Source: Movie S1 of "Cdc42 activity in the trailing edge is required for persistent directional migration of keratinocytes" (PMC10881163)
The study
The authors image cultured normal human epidermal keratinocytes (NHEKs) on fibronectin-coated glass, stimulated to migrate with EGF, and ask how the Rho GTPases Rac1, Rho and Cdc42 relate to the way these cells move.

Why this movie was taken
It is part of the basic description of GTPase activity in motile keratinocytes; no knockdown or drug is described for it. Three panels, each a different cell with one mCherry-tagged sensor: left Rac (three p67phox GTPase-binding domains), middle Rho (Rhotekin GBD), right Cdc42 (WASP GBD). The sensors bind the active endogenous GTPase and move to the membrane, so a brighter local TIRF signal near the glass is read as more activity. The colours appear to be an intensity scale (dark/purple low, yellow/white high), not different markers. TIRF imaging, 3 frames per min (20 s apart), 119 frames; the printed clock runs from 00:00 to 39:20 min. Scale bar 10 µm.

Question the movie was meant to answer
Where in a moving keratinocyte is each sensor signal high or low, and how does this relate to cell edge movement over time?

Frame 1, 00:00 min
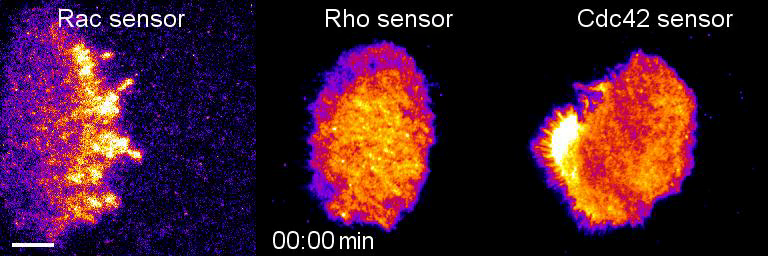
Epidermal keratinocytes crawl to close wounds, and here EGF drives single cells over fibronectin, to which they hold through integrins. Movement depends on actin pushing the front membrane outward while myosin II contracts and pulls in the rest. Rho GTPases, switched on by GEFs and off by GAPs, direct this: in many cells Rac1 drives branched actin through WAVE and Arp2/3, Cdc42 acts through WASP-family proteins and formins, and Rho promotes contractility through ROCK. Each sensor binds one active GTPase subfamily at the membrane (the Rac probe does not separate Rac1 to Rac3; PMC10724141), so the movie can test whether activity precedes, accompanies or follows edge movement, though each cell reports only one subfamily.

At the start, the Rac cell concentrates its signal in patches and short finger-like projections along one margin, with much less behind them. The Cdc42 cell is also polarised, with an intense crescent in a ribbed, fan-like lobe on one side; the ribs could be actin bundles of a protrusion or fibres left by a withdrawing edge. The Rho cell instead carries a mottled signal across most of its underside and a dimmer rim, broadest at one end, with no obvious front. Closer contact with the glass could also raise TIRF signal. Whether these edges are advancing or retracting cannot be told yet.

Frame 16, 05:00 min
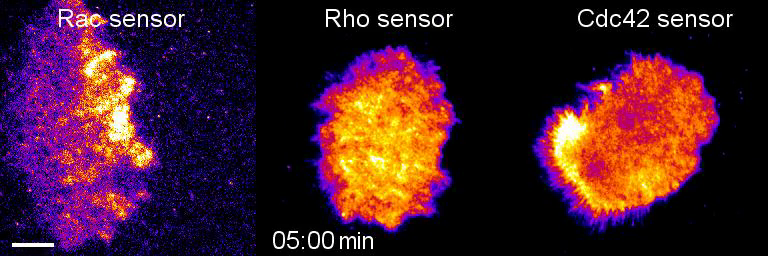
The Rac and Cdc42 cells now relate activity to movement differently. The Rac cell opens with a large burst: from 00:20 to about 01:40 a patch of Rac activity fills the area some 7-10 µm behind its upper front, then shrinks while signal regathers along the margin. That margin advances by about 3 µm, and its fingers partly merge into a broader front. Such rapid rise and fall suggests local cycles of activation and inactivation. In the lower sector signal stays high until about 03:00; one edge then steps out about 3 µm as signal falls, so protrusion need not match current Rac activity and existing actin may carry it forward.

The Cdc42 cell extends mainly on the side opposite its crescent, by about 5 µm, where signal is only moderate. The crescent barely moves, pulls in slightly and spreads along the adjoining spiky margin, so this is more likely a holding or early retracting rear, with the ribs probably retraction fibres.

The Rho cell drifts sideways, one flank advancing while the other withdraws and its dim rim narrows. Flickering clusters brighten beneath the body, perhaps pulses of contractile signalling, though closer membrane contact with the glass could contribute.

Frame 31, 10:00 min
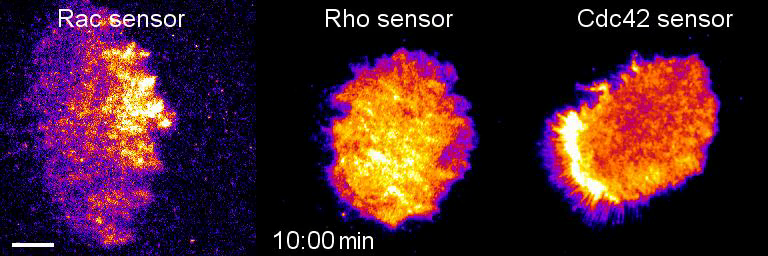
The Rac and Rho cells now both translocate, but their fronts carry opposite sensor signals. The Rac cell advances its high-signal margin by about 5 µm while its weakly labelled rear follows. A patch of activity flares behind the lower front between about 06:20 and 08:20, then fades as the signal consolidates at the middle and upper front, where the cell reaches furthest, consistent with local Rac activation supporting actin-driven protrusion.

The Rho cell pushes a new lobe about 5 µm out through a notch on its advancing flank between 05:40 and 07:00, with Rho signal only about a third of that under the body, while the opposite flank withdraws. The lobe then slows to about 1 µm in 3 min, and its Rho signal begins to climb, to nearly half the body level by 10:00. Low Rho probably permits the fast push, though thin or lifted membrane could also look dim at first. The bright clusters gather under the lower body.

The Cdc42 cell draws its crescent into a tighter band and pulls in beside it, leaving longer thin fibres, while the far corner extends with only moderate signal. This strengthens the rear reading; high Cdc42 activity accompanies slow retraction, but cause remains untested.

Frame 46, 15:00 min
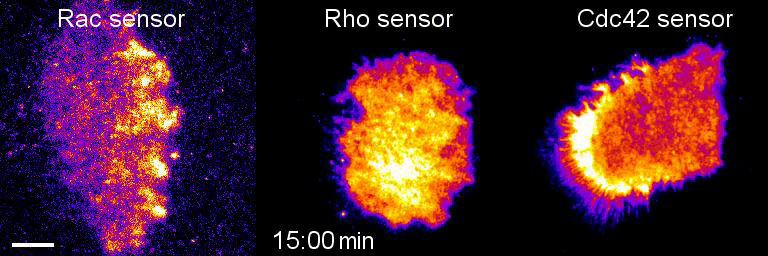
The Rac and Cdc42 cells keep translocating, while the Rho cell's new lobe changes state. The lobe has stopped advancing, and the Rho rise that began as it slowed continues until about 11:40, when signal levels off near 60% of the body's; the edge then holds for the next 3 min. Rho activity here follows protrusion, and may help to stabilise or contract the new area, although the membrane settling closer to the glass would also brighten it. The clusters under the lower body intensify as the opposite flank withdraws, probably marking a contractile zone.

The Rac cell redistributes activity from one large block into several foci along its front. In the lower sector, signal first brightens behind the edge, then concentrates at the lobe tips as they advance about 4 µm. This fits renewed Rac-driven actin assembly, although not every brightening yields immediate extension.

The Cdc42 cell moves its crescent inward by 2-3 µm, wraps it farther around the flanks and trails fibres. Its moderate-signal front extends, first midway, then at the upper corner, so the retracting-rear reading now looks firm.

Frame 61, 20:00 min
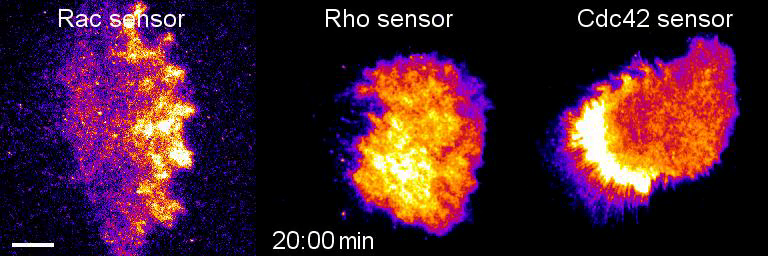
The Rho cell becomes clearly polarised, with Rho activity low at its front and high toward its rear. Its brightest clusters hold nearly still over the glass while the rear flank pulls in toward them by 3-6 µm, deepens its notch and leaves thin fibres, and the other flank moves away. Rho-driven actomyosin contraction around these clusters probably helps detach this side. From about 17 min, a new low-Rho lobe spreads from the upper part of the opposite flank, repeating the earlier pattern of extension with little Rho signal.

The Rac cell advances its front by about 3-4 µm, and its rear keeps pace. Large patches flare up to about 11 µm behind the middle front at 15:20 and again around 16:20, each shrinking within a minute, while smaller foci dim and rebuild at the tips of pointed lobes. Rac activation is therefore repeated and reaches well behind the edge, though a focus at the mid-lower front settles in for longer.

The Cdc42 cell thickens its rear band inward while the arm along the upper flank fades, and its moderate-signal front extends about 3 µm. The signal therefore strengthens where the rear narrows, although closer glass contact could contribute.

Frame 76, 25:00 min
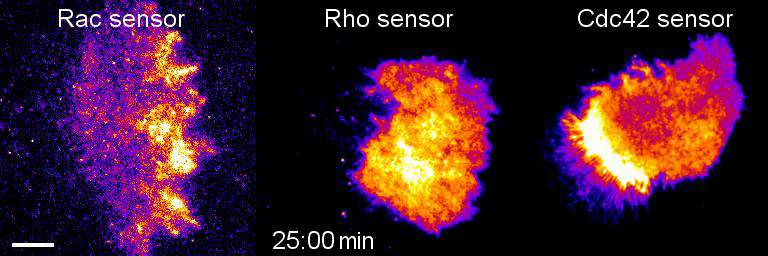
The Cdc42 cell sharpens its polarity. Its front pushes out by 1-2 µm, mostly by about 22 min, while signal in the upper leading lobe falls and stays low. This part of the front therefore shows no sustained rise in Cdc42 activity, though thin or lifted membrane would also look dim. The rear band shortens and straightens as its upper end fades and the edge draws in around it, still trailing fibres.

The Rac cell runs two kinds of activity side by side. At the middle front a broad patch flares by 21:00 and is almost gone by 21:40, whereas one focus at the mid-lower front stays bright for the full 5 min. That edge hardly advances, yet a slender, weaker-signal projection extends about 5 µm just beside it. The lower lobe extends its tip while its signal is low, then rebuilds activity behind the tip by 25:00. Rac probably helps sustain protrusion without setting each step's timing.

The Rho cell widens its low-Rho upper front slightly. The rear notch deepens by a few micrometres, although the brightest Rho clusters lie below it and shrink, so contraction may be transmitted from neighbouring cortex.

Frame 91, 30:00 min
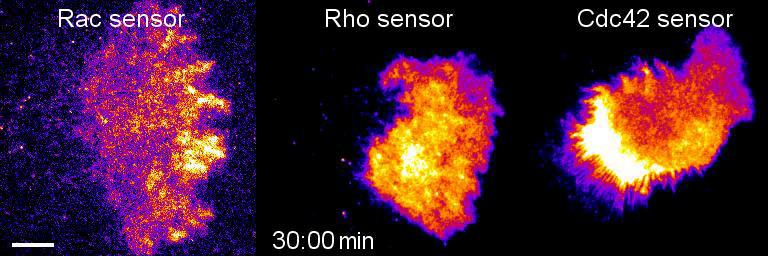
The Rac cell separates activation from edge advance, then couples them again. Its mid-lower focus stays intense for about 2 min while the adjacent edge stands still. After 27:20 the signal breaks outward into the weakly labelled projection, and the edge below it fills forward by 2-3 µm within a minute. Rac may therefore build signal before actin or adhesions allow movement. The lobe above carries its focus at the tip through a 5 µm advance, whereas the lower lobe stalls after about 27 min as its signal fades.

The Cdc42 cell reverses the recent shortening of its rear band: signal spreads back up the flank, thickens inward and runs along the ribbed lower margin as these edges draw in. Its low-signal front gains about 2 µm, so high activity still marks withdrawal.

The Rho cell widens its rear notch and pulls that side in about 2 µm, while its dim upper front broadens slightly. One cluster persists near the rear, probably within a contractile region.

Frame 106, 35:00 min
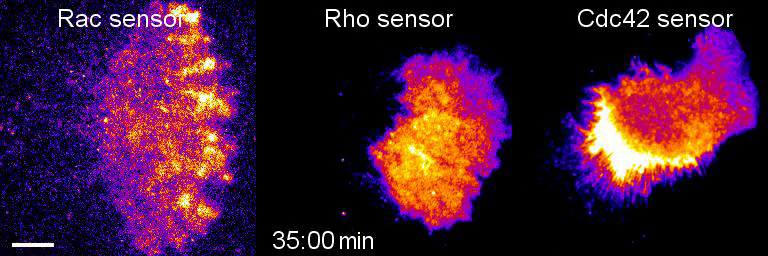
The Rho cell expands its low-Rho front while activity falls in its body. The dim zone broadens down the leading flank, which gains about 2-3 µm, again showing extension with little Rho signal. The mid-body cluster stays strong until about 33 min, then shrinks to a streak by 34-35 min as signal drops by roughly a tenth across the whole underside. Meanwhile the upper rear projection pulls in by about 5 µm and the lower tip by about 2 µm. Neither carries the brightest signal, so tension may be transmitted from the body, although reduced glass contact could contribute to the dimming.

The Rac cell redistributes activity: its mid-lower block spreads inward and breaks into small foci after about 34 min, while lobes higher along the front brighten. Near the lower notch the edge creeps out about 2 µm before Rac signal rises behind it at about 32:40; it then pauses, and steps out a further 2 µm only at 34:40, when local signal is low again. Activation and advance are therefore only loosely linked here.

The Cdc42 cell thins its rear band and extends it along the ribbed lower margin as the rear draws in by 2-3 µm, while its front dims further and gains only about 1 µm.

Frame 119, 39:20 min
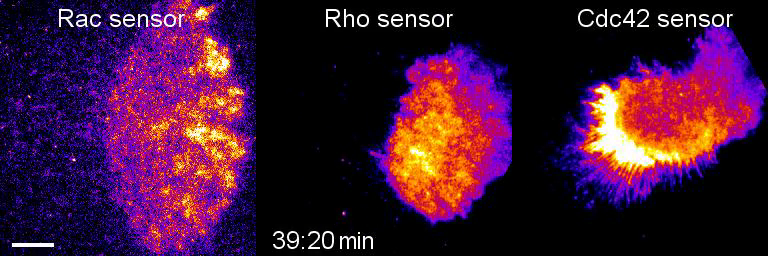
The Rac cell sets off its broadest burst of recent minutes. By 35:40 foci flare across the mid-lower front, one roughly 10 µm behind the edge. They break up and spread by 36:20 and largely fade by 37:20, suggesting rapid activation followed by inactivation. The lower notch closes by about 3 µm as the burst starts, and the nearby edge gains 2-4 µm, partly after the fading, while the upper focus condenses but its tip barely advances. Rac activity thus favours the protruding side without dictating each step.

The Rho cell pulls in its rear projection by about 4 µm, leaving a thin fibre. A streak of clusters flickers beneath the body a few micrometres from this edge, with only a modest local rise around 37:20, so contraction may act there, but no clear Rho burst drives the withdrawal. The low-Rho zone advances about 2-3 µm along the middle and lower leading flank, at least where the image border does not cut it off, while the upper front hardly moves.

The Cdc42 cell keeps its intense band at the withdrawing rear; lower fibres lengthen as the margin retreats by 2-3 µm, while the visible dim front gains 1-2 µm. Across the movie, Rac marks the front, while Rho and Cdc42 are stronger toward the rear; causation remains untested.

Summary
EGF-stimulated keratinocytes crawl by extending one side and withdrawing the other, and each sensor reports where one active GTPase subfamily gathers during that cycle. The Rac cell keeps its signal along the leading margin from 00:00 and advances 25-30 µm by 39:20. Its foci flare, split and fade, some within 1-2 min, while others persist for about 5 min or more; the largest burst comes at 00:20-01:40. The Rho cell starts without an obvious front. At 05:40-07:00 it pushes out a low-Rho lobe, whose signal climbs from about 07:00 to 11:40 as it slows and stops. By 20:00 it is polarised, with Rho clusters that hold their place while the rear draws in toward them, and a dim front that broadens until the end. The Cdc42 cell carries an intense crescent from the start. This becomes a band at the withdrawing, fibre-trailing rear (10:00-39:20), while the opposite front extends and dims. In other cells, Rac drives branched actin and Rho drives myosin contraction; neither actin nor myosin was imaged here.

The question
The movie answers this partly. Location is clear within each cell: Rac signal is high on the protruding side, Rho is low at the front and higher in the body and toward the rear (20:00-39:20), and Cdc42 is highest at the retracting rear (10:00-39:20). Timing is less clear. Rac rose before one local advance (about 27:20), but near the lower notch (32:40-34:40) edge steps came both before and well after the rise, some weakly labelled projections extended and some bright edges stalled (20:00-25:00). The brightest Rho clusters did not always lie beside the retracting edge. With one cell per sensor, no membrane control and no perturbation, this movie cannot exclude contact effects, show how the GTPases overlap, or establish cause.

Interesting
First, Cdc42 signal peaks at a retracting rear, although Cdc42 is often linked to fronts. In companion movies a control keratinocyte shows the same rear patch, cells given either of two Cdc42 siRNAs lack it, and the fibroblasts shown are brightest at protruding ends instead. This makes folded or close membrane alone an unlikely explanation. Cdc42 may act on contractility there through MRCK kinases, which can regulate actomyosin (PMC3940853), but that is a guess from this movie. I am confident of the location, not of the function. Test by imaging a membrane marker beside the sensor, then inhibiting Cdc42 locally with optogenetics.

Second, Rho signal climbed in a new lobe over 4-5 min, starting as its fast push ended (07:00-11:40). In other cells Rac activity accompanies protrusion and Rho follows during retraction (PMC10724141). Here the lobe stalled without retracting, so Rho may stabilise new area. Confidence is low to moderate, since this is one clear event and settling onto the glass could mimic it. Test with edge-velocity cross-correlation in many cells, using myosin and membrane markers and ROCK inhibition.

Third, Rac patches flared around 10 µm behind the edge and then broke up within a minute or two, repeatedly (00:20-01:40, 15:20, 16:20, 21:00, 35:40-37:20). This suggests an excitable Rac network with local feedback, which is a guess. Test with faster imaging alongside Arp2/3 or WAVE, PI3K inhibition and optogenetic Rac pulses.

